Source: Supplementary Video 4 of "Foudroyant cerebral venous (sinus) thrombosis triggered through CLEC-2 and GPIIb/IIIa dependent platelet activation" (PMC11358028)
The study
The authors inject mice intravenously with different forms of INU1, an antibody against the platelet receptor CLEC-2 (whole two-armed IgG, or smaller fragments such as the one-armed fab), and examine platelets, brain vessels and behaviour.

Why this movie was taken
It shows a living, anaesthetised mouse given whole INU1-IgG (0.75 µg per g body weight); companion movies show vehicle and INU1-fab. A cranial window was placed over the superior sagittal sinus, a large vein along the top of the brain, and filmed by confocal microscopy with a 10x objective. Green: platelets (labelled anti-GPIX antibody derivative). Magenta: both the vessel lining (anti-CD105) and the vessel lumen (fluorescent albumin). Single panel. The printed clock runs from 00:00 to 59:40 min. Treatment was given after 5 min of imaging without stopping; whether clock zero is the start of imaging or the injection is not stated. Scale bar 100 µm.

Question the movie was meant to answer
What happens to platelets and blood flow in and around the sinus during the recording with INU1-IgG, and do any thrombi form?

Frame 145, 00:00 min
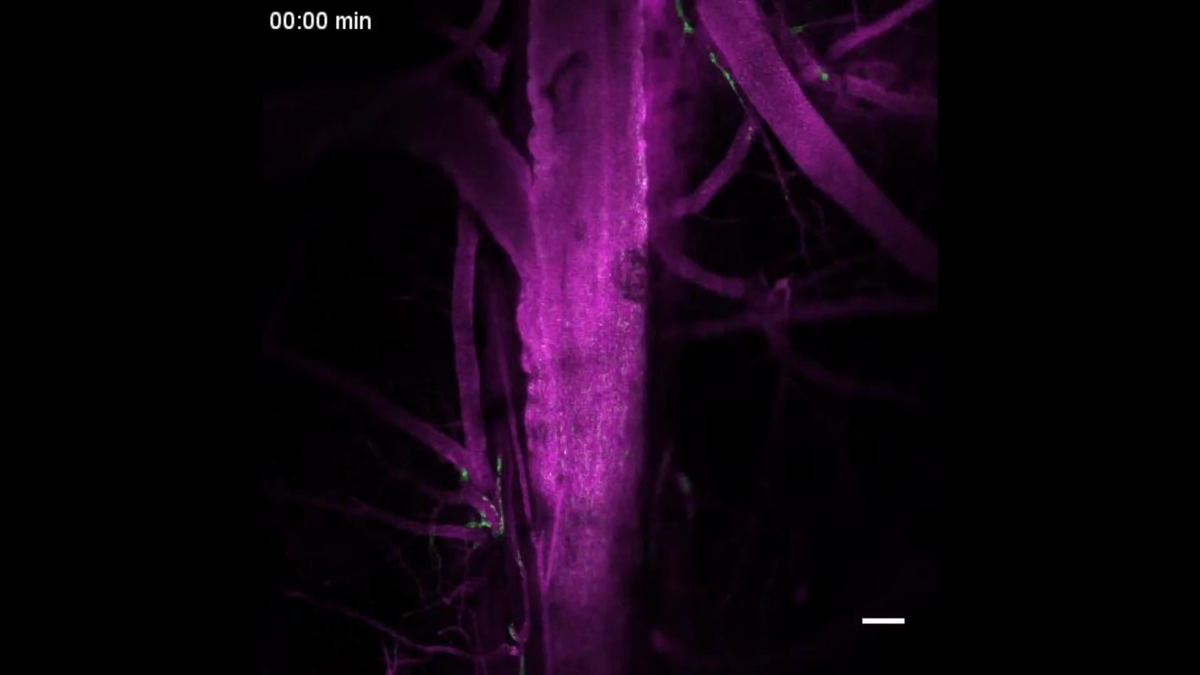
The superior sagittal sinus, the wide vessel running through the field, is a dural vein that collects blood from the brain surface, with smaller vessels beside it and a large branch meeting its wall. Normally platelets pass through as separate, resting cells, while an intact endothelium offers them little to adhere to. CLEC-2 is a platelet receptor that signals through the kinase Syk when its ligand, such as podoplanin, clusters it. Two-armed INU1-IgG can bridge receptors and activates mouse platelets, whereas its fab does not activate them in vitro (PMC10082178), so the experiment probes what the bivalent antibody does to platelets and venous drainage.

The movie's title card says that time runs from injection, so clock zero is the moment of treatment. The sinus then looks open: albumin and CD105 signal spans its width, and the platelet label appears only as fine pale specks, often strung along the vessel axis, as expected of single platelets carried in flow. One frame cannot give flow speed. No platelet mass occupies the sinus. A dark patch at one wall lacks platelet signal, so it is not evidently a platelet thrombus; an overlying structure is possible.

Bright platelet-label deposits already sit along small vessels beside the sinus. They may be platelets adhering after window surgery, or label held by perivascular cells. Being present at injection, they serve as a baseline, not evidence of an INU1 effect.

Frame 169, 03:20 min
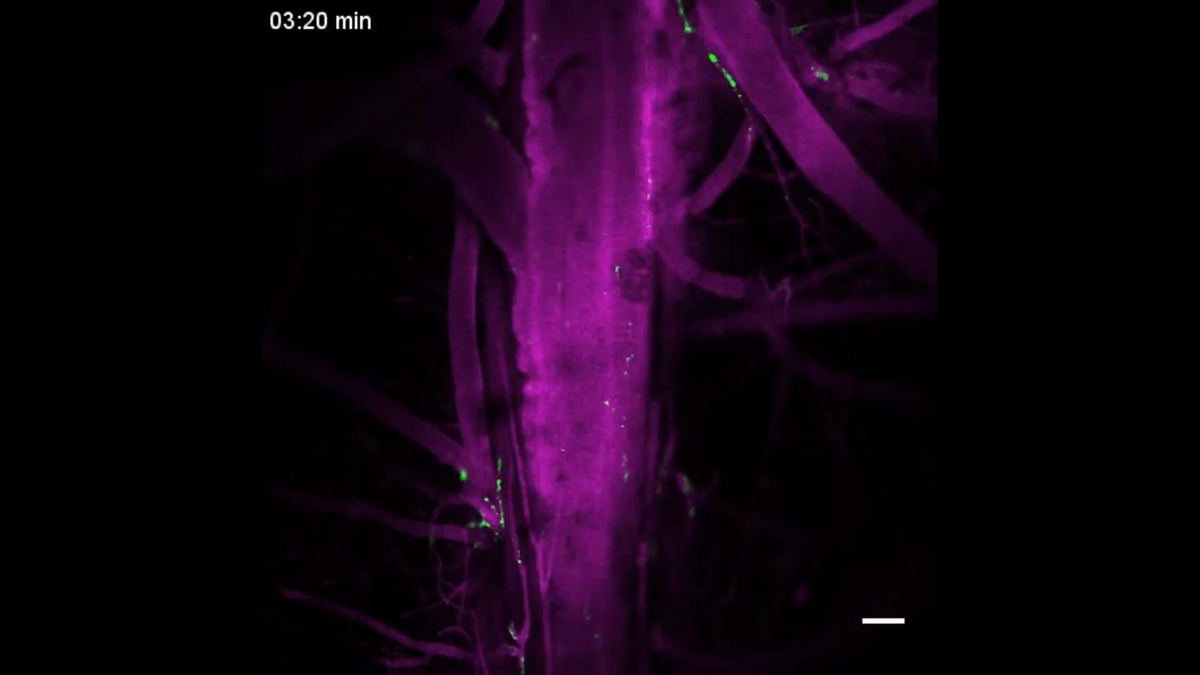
Free platelets disappear from the sinus within about three minutes of INU1-IgG injection, and a few small clusters stay behind. The fine speckle of single platelets is already weaker by about a quarter at 01:05, has halved by about 01:20 and is close to background by 02:45. Albumin in the same blood falls far less, and the neighbouring large vein loses its speckle while its albumin holds steady, so this is platelet loss and not just a focus shift. Coarser, brighter spots appear from 01:40, and at 02:10 one is stretched into a long axial streak in a single frame, as expected of a clump moving with the stream while it is scanned. From about 02:10 a string of clusters holds its place near one wall, and a smaller group stays farther along the sinus, so these platelets are probably adhering. The cluster beside the dark patch holds for about a minute.

This fits bivalent IgG crosslinking CLEC-2, with Syk signalling driving aggregation and platelets being trapped or cleared; organs outside the field cannot be seen. Some of the lost platelets probably lodge nearby: the deposit in a small vessel beside the large vein doubles between about 00:50 and 01:40, just as the free platelets vanish. Albumin still fills the sinus, and no clot blocks it.

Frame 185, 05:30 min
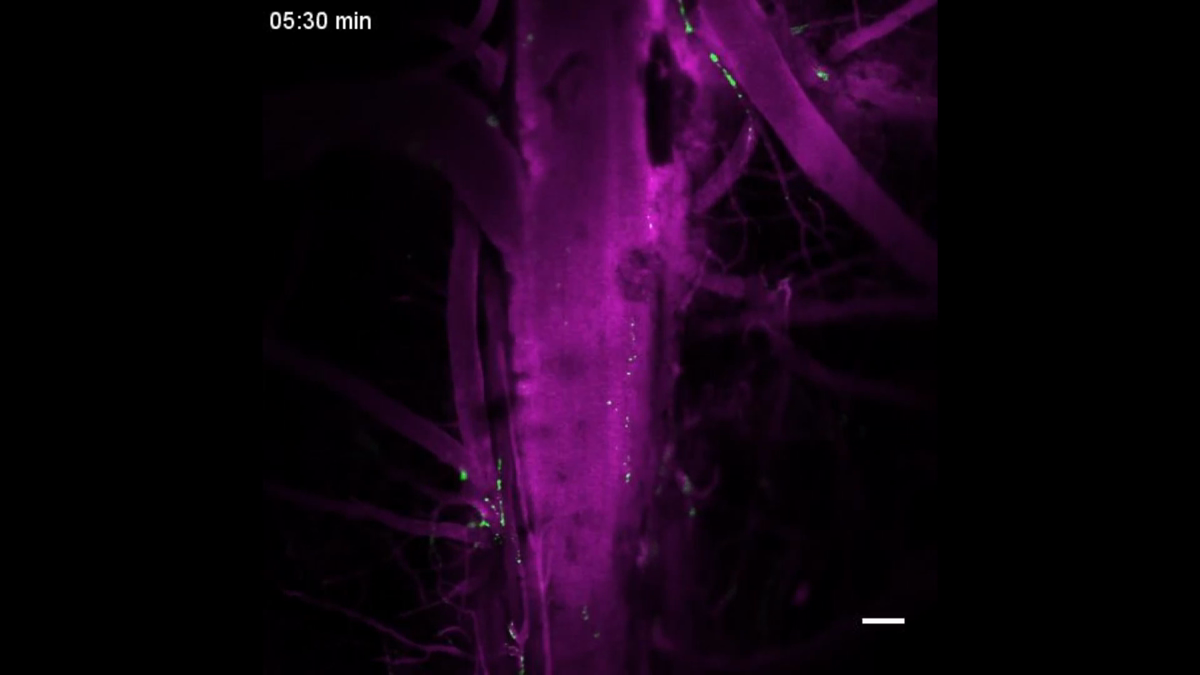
The platelets still in the sinus are now mostly held in place, and few new ones join them. The string of small clusters along one wall keeps its positions through 05:30, which supports firm adhesion, but the clusters hardly enlarge. Not all adhesion lasts: the cluster beside the dark patch leaves abruptly by about 03:30. The fine speckle of single platelets does not return, so the circulating pool in view stays depleted and probably offers little material for thrombus growth. Deposits along the side vessels stay much as they were.

A sharply bordered void opens along the outer edge of the sinus wall at 04:35 and lengthens within a minute to nearly 300 µm. It excludes albumin and carries no platelet label, so it is not evidently a platelet thrombus. Fine vessels nearby come into view over the same period, so a pocket of fluid or gas, or tissue movement exposing an unlabelled space, is likelier; a platelet-poor clot is not excluded. Albumin signal just beyond the void rises by about half between 03:20 and 05:30, and the tissue along that wall brightens as well. Plasma may be collecting or leaking there, although a depth change could contribute. Albumin still fills the main sinus, although its persistence alone does not prove flow.

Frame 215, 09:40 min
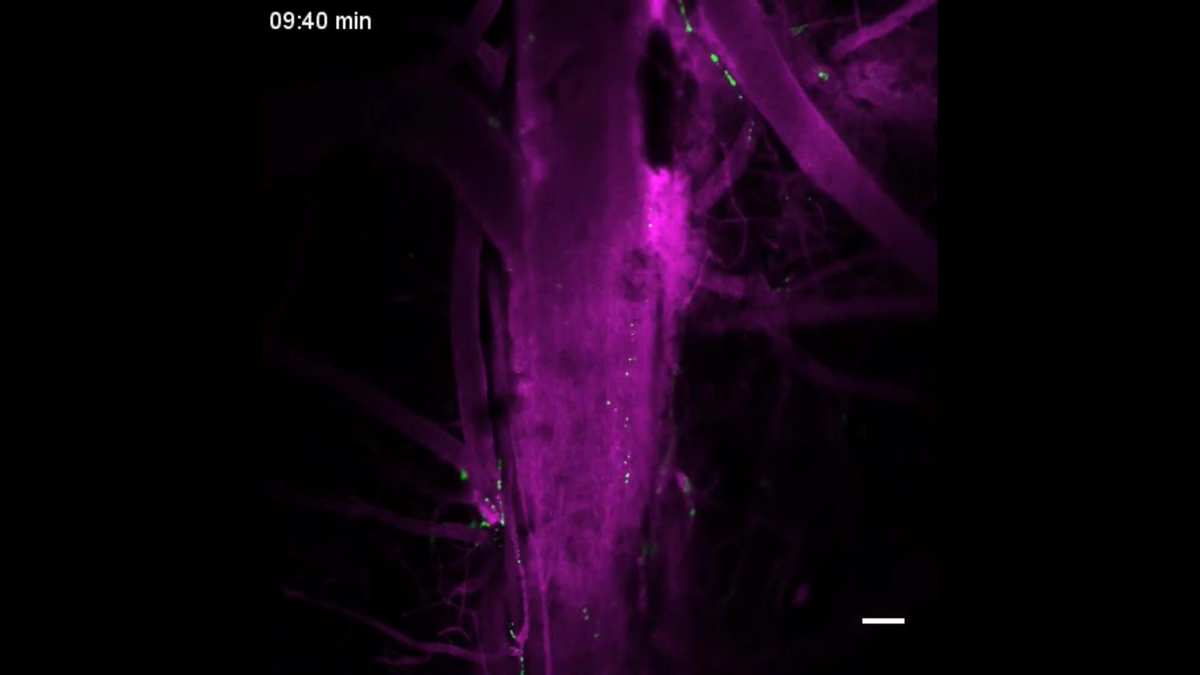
Albumin is probably building up in two places beside the sinus, while the platelets inside it stay sparse and do not form a growing thrombus. The patch just beyond the end of the void keeps brightening from 05:30 and levels off near 09:00, and a smaller spot among the platelet-bearing side vessels on the opposite side brightens abruptly between about 06:30 and 07:00. CD105 is unlikely to rise this quickly, so the likelier source is albumin leaking through damaged endothelium or collecting where drainage is slow. Neither patch gains much platelet label, so neither is evidently a platelet clot.

The string of adherent clusters holds its positions without enlarging, and the fine speckle of single platelets does not return. A small side vessel near the bright patch loses its albumin signal by about 07:35, leaving only a few platelet specks; local plugging could do this, but so could a focus shift. The sinus lumen becomes more mottled toward 09:40. Uneven or slower flow could cause this, but the whole field starts to dim at about 09:00, so the change is at least partly optical. Albumin still spans the lumen, so no complete blockage is visible.

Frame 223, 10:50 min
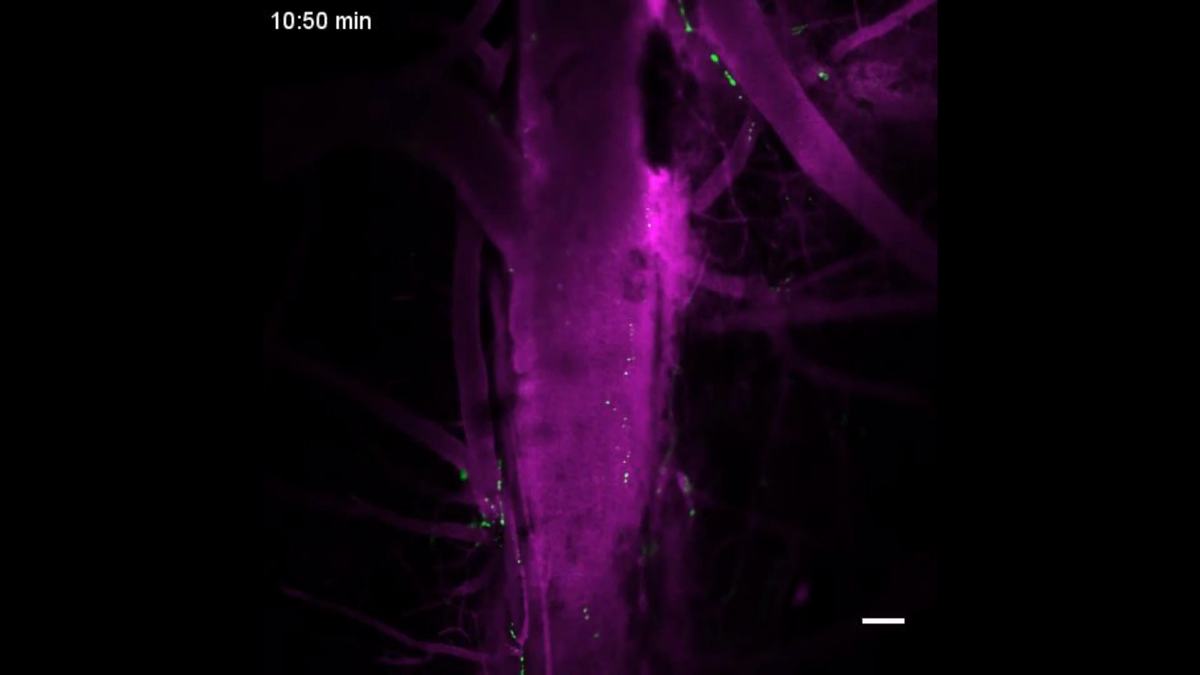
The platelet response has reached a plateau, and one of the two bright spots beside the sinus reverses. The spot among the platelet-bearing side vessels fades from about 09:30 and is nearly gone by 10:50, while the platelets around it stay put. Albumin leaked into tissue would rarely clear so fast, so leakage, which I suggested earlier, now looks unlikely there. Plasma that pooled briefly in a small vessel and then washed out would fit. A focus shift is at least as plausible, because the whole field, including the large vein across the sinus, dims by about a tenth over the same minute or two. The patch beyond the void dims slightly with the rest but stays bright, so a leak or trapped plasma remains possible there, with only a few platelet specks along its inner edge.

The adherent clusters keep their positions without growing, consistent with few free platelets left to join them. The sinus lumen becomes smoother as its mottling fades, so the earlier unevenness was temporary and does not show progressive stasis. Albumin still spans the vessel, and no occluding thrombus is visible, although flow itself cannot be judged from this.

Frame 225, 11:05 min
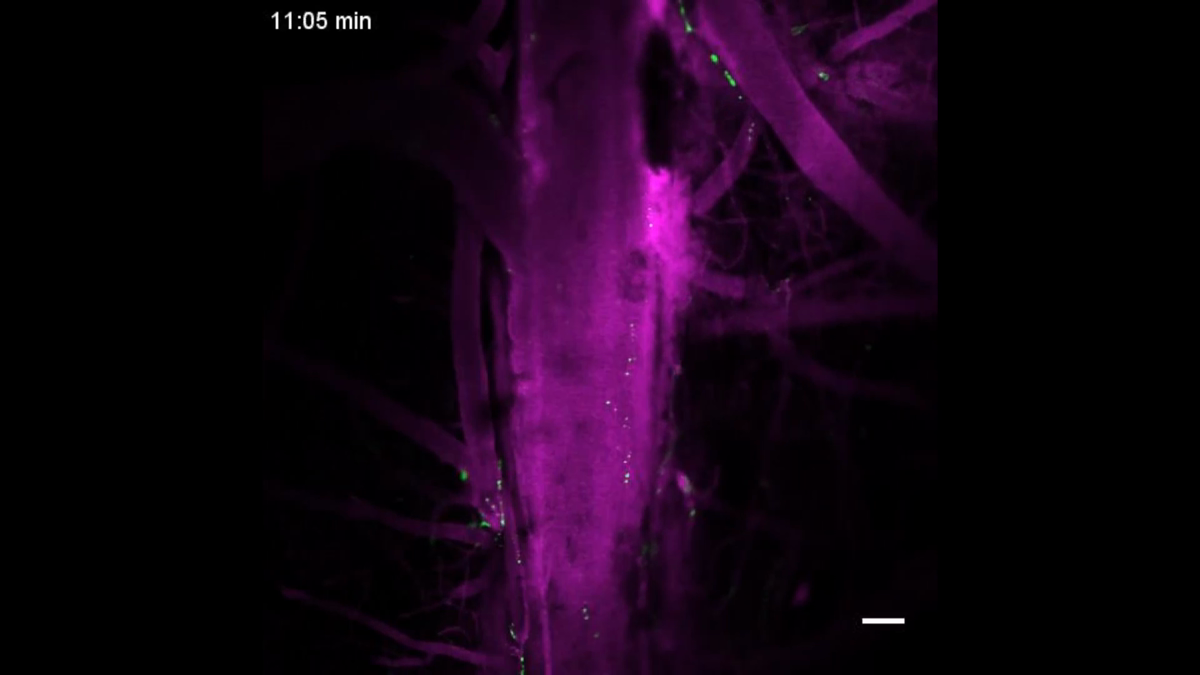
The platelet response stays on its plateau: the adherent clusters along the sinus wall hold their positions without growing, and no fine speckle of single platelets returns. Over these 15 seconds no platelet mass begins to fill the sinus.

Albumin in the sinus looks somewhat brighter by 11:05 and is arranged in faint bands along the vessel axis. Blood entering from different tributaries can run side by side with little mixing, so the bands could reflect continuing laminar flow, but a single frame cannot establish that. A small change in focal depth is at least as likely to explain the brightening, because the large branch dims while fine capillary loops appear beside the sinus on both sides. For the same reason, those loops should not be read as newly perfused, nor the slight dimming of some side-vessel platelet deposits as detachment. The bright patch beyond the void persists, so a leak or trapped plasma there remains unresolved.

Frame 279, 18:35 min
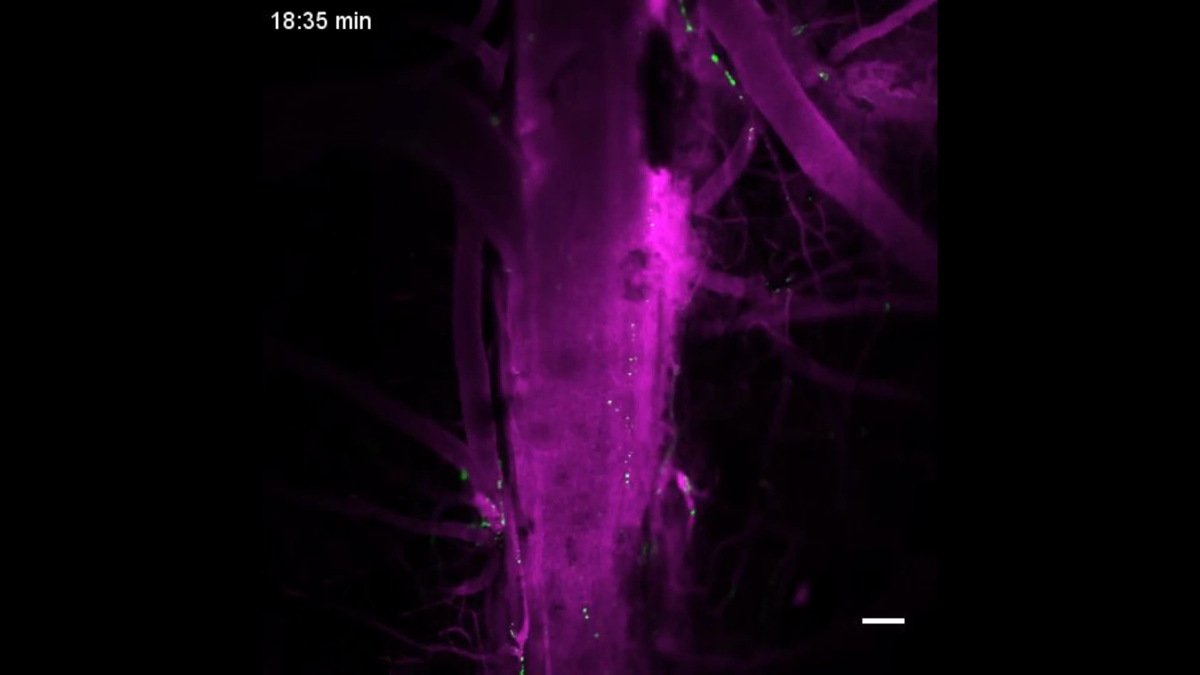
The platelets in the sinus remain in a stable, depleted state, although small arrests still show outside it. The string of adherent clusters keeps nearly the same positions without merging or growing over seven and a half minutes, and the fine speckle of free platelets does not return. Firm adhesion without recruitment fits a shortage of circulating platelets, although desensitised CLEC-2 could also contribute. A new platelet spot appears at 11:15 in a fine vessel beside the large vein and stays, so a remaining platelet or small aggregate may have lodged there, unless it came into focus. No occluding thrombus forms, and albumin still spans the sinus.

The patch beyond the void stays bright and its hazy edge extends outside the sinus wall, while albumin signal also strengthens along the adjoining wall. Its persistence favours leaked or poorly cleared plasma over a brief change in flow, but the source remains unproven.

Platelet deposits along the near-side vessel, outside the brightening wall, also gain signal, by roughly half or more, while those on the opposite side weaken. Recruitment on one side is possible. A slow tilt of the tissue is likelier to move both sides in opposite directions, since the sinus itself dims at the end near the branch and brightens at the far end. The same tilt, or intermittent plasma filling, could explain why the spot on the opposite side brightens again by 13:35 and then weakens.

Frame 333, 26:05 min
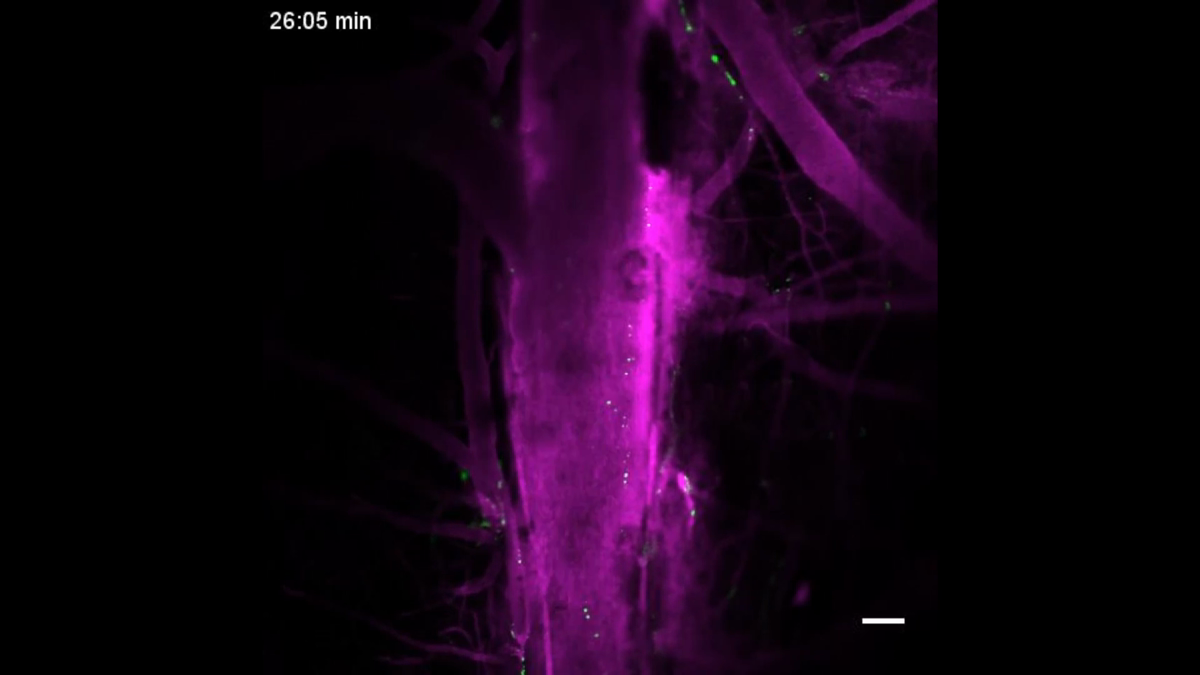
Albumin is spreading slowly along one side of the sinus, while the platelets in the lumen stay in their depleted plateau. From the bright patch beyond the void, a strong albumin band brightens and lengthens along the wall toward the far end of the sinus. Haze also builds outside that wall, including around the small platelet-bearing side vessel. This gradual, lasting spread with a diffuse outer edge makes leakage into the vessel wall or surrounding dura more likely than a brief flow change, although a layer of slow plasma near the wall remains possible. A slow tilt of the tissue probably exaggerates it, since the far end of the sinus brightens while the end near the branch and the vessels on the opposite side dim. A narrow channel beside the wall becomes visible from about 20:40, first low down and then upward over several minutes. It may be filling with albumin, but the same movement could also reveal it.

The adherent clusters in the sinus neither grow nor detach, and no platelet mass accompanies the albumin band, so it is not evidently a platelet thrombus. A small platelet deposit beside the narrow channel nearly doubles in signal, and those of the near-side vessel rise by up to about a third, while deposits on the opposite side lose about a third; slow recruitment and tilt cannot be told apart here. Albumin still spans the sinus, with no visible occlusion.

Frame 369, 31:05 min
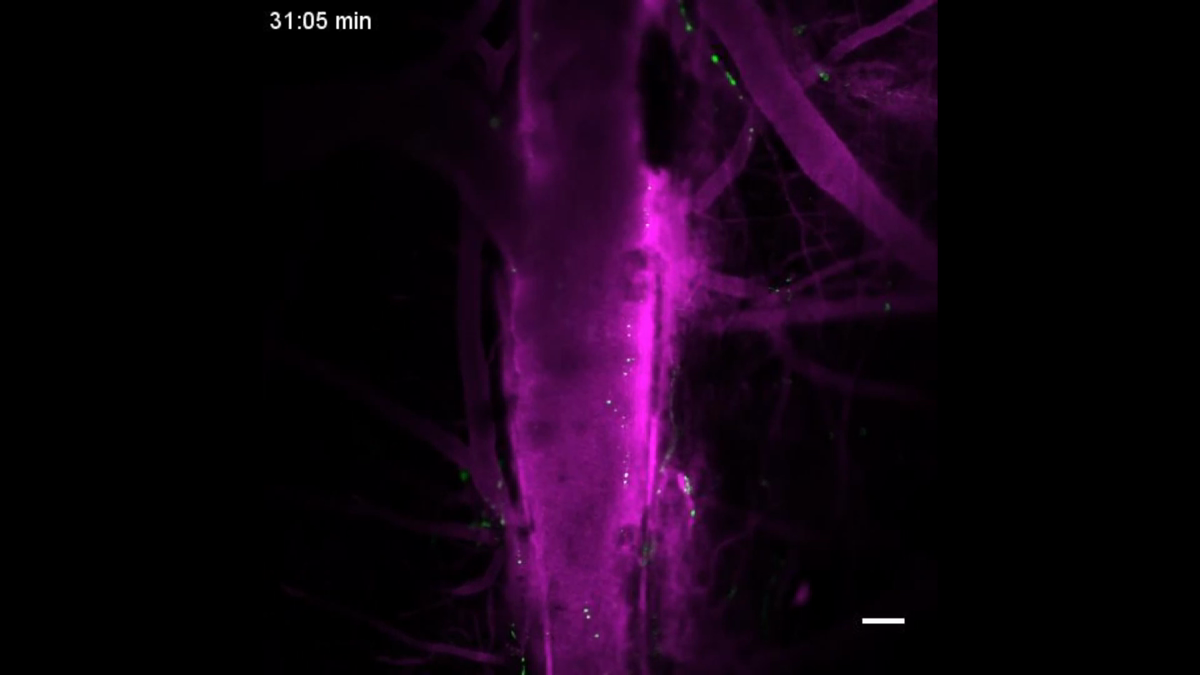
The platelets stay on their depleted plateau, and the albumin beside the sinus stops advancing visibly. The adherent clusters keep their positions for another five minutes without growing, and no free-platelet speckle or occluding mass appears. Albumin's bright wall band and the haze outside it persist at much the same extent. That suggests plasma retained in the wall or dura, with any further leak now slow, although slow plasma in a wall channel is still possible.

Albumin signal fades in the platelet-bearing side vessels on the opposite side, and their platelet deposits fade with it, to roughly a quarter of their strength at 05:30. Because both labels weaken together and gradually, these vessels are more likely leaving the focal plane than emptying past a plug or shedding platelets.

The upstream or downstream direction is unknown, but the sinus near the large branch dims, as does much of the field after about 30:00, including the large vein across the sinus by about a tenth. A general loss of plasma albumin is unlikely because the far end of the sinus holds its brightness. Tissue or focus movement is likelier than a clot, since the dim region has soft edges and albumin still spans the lumen.

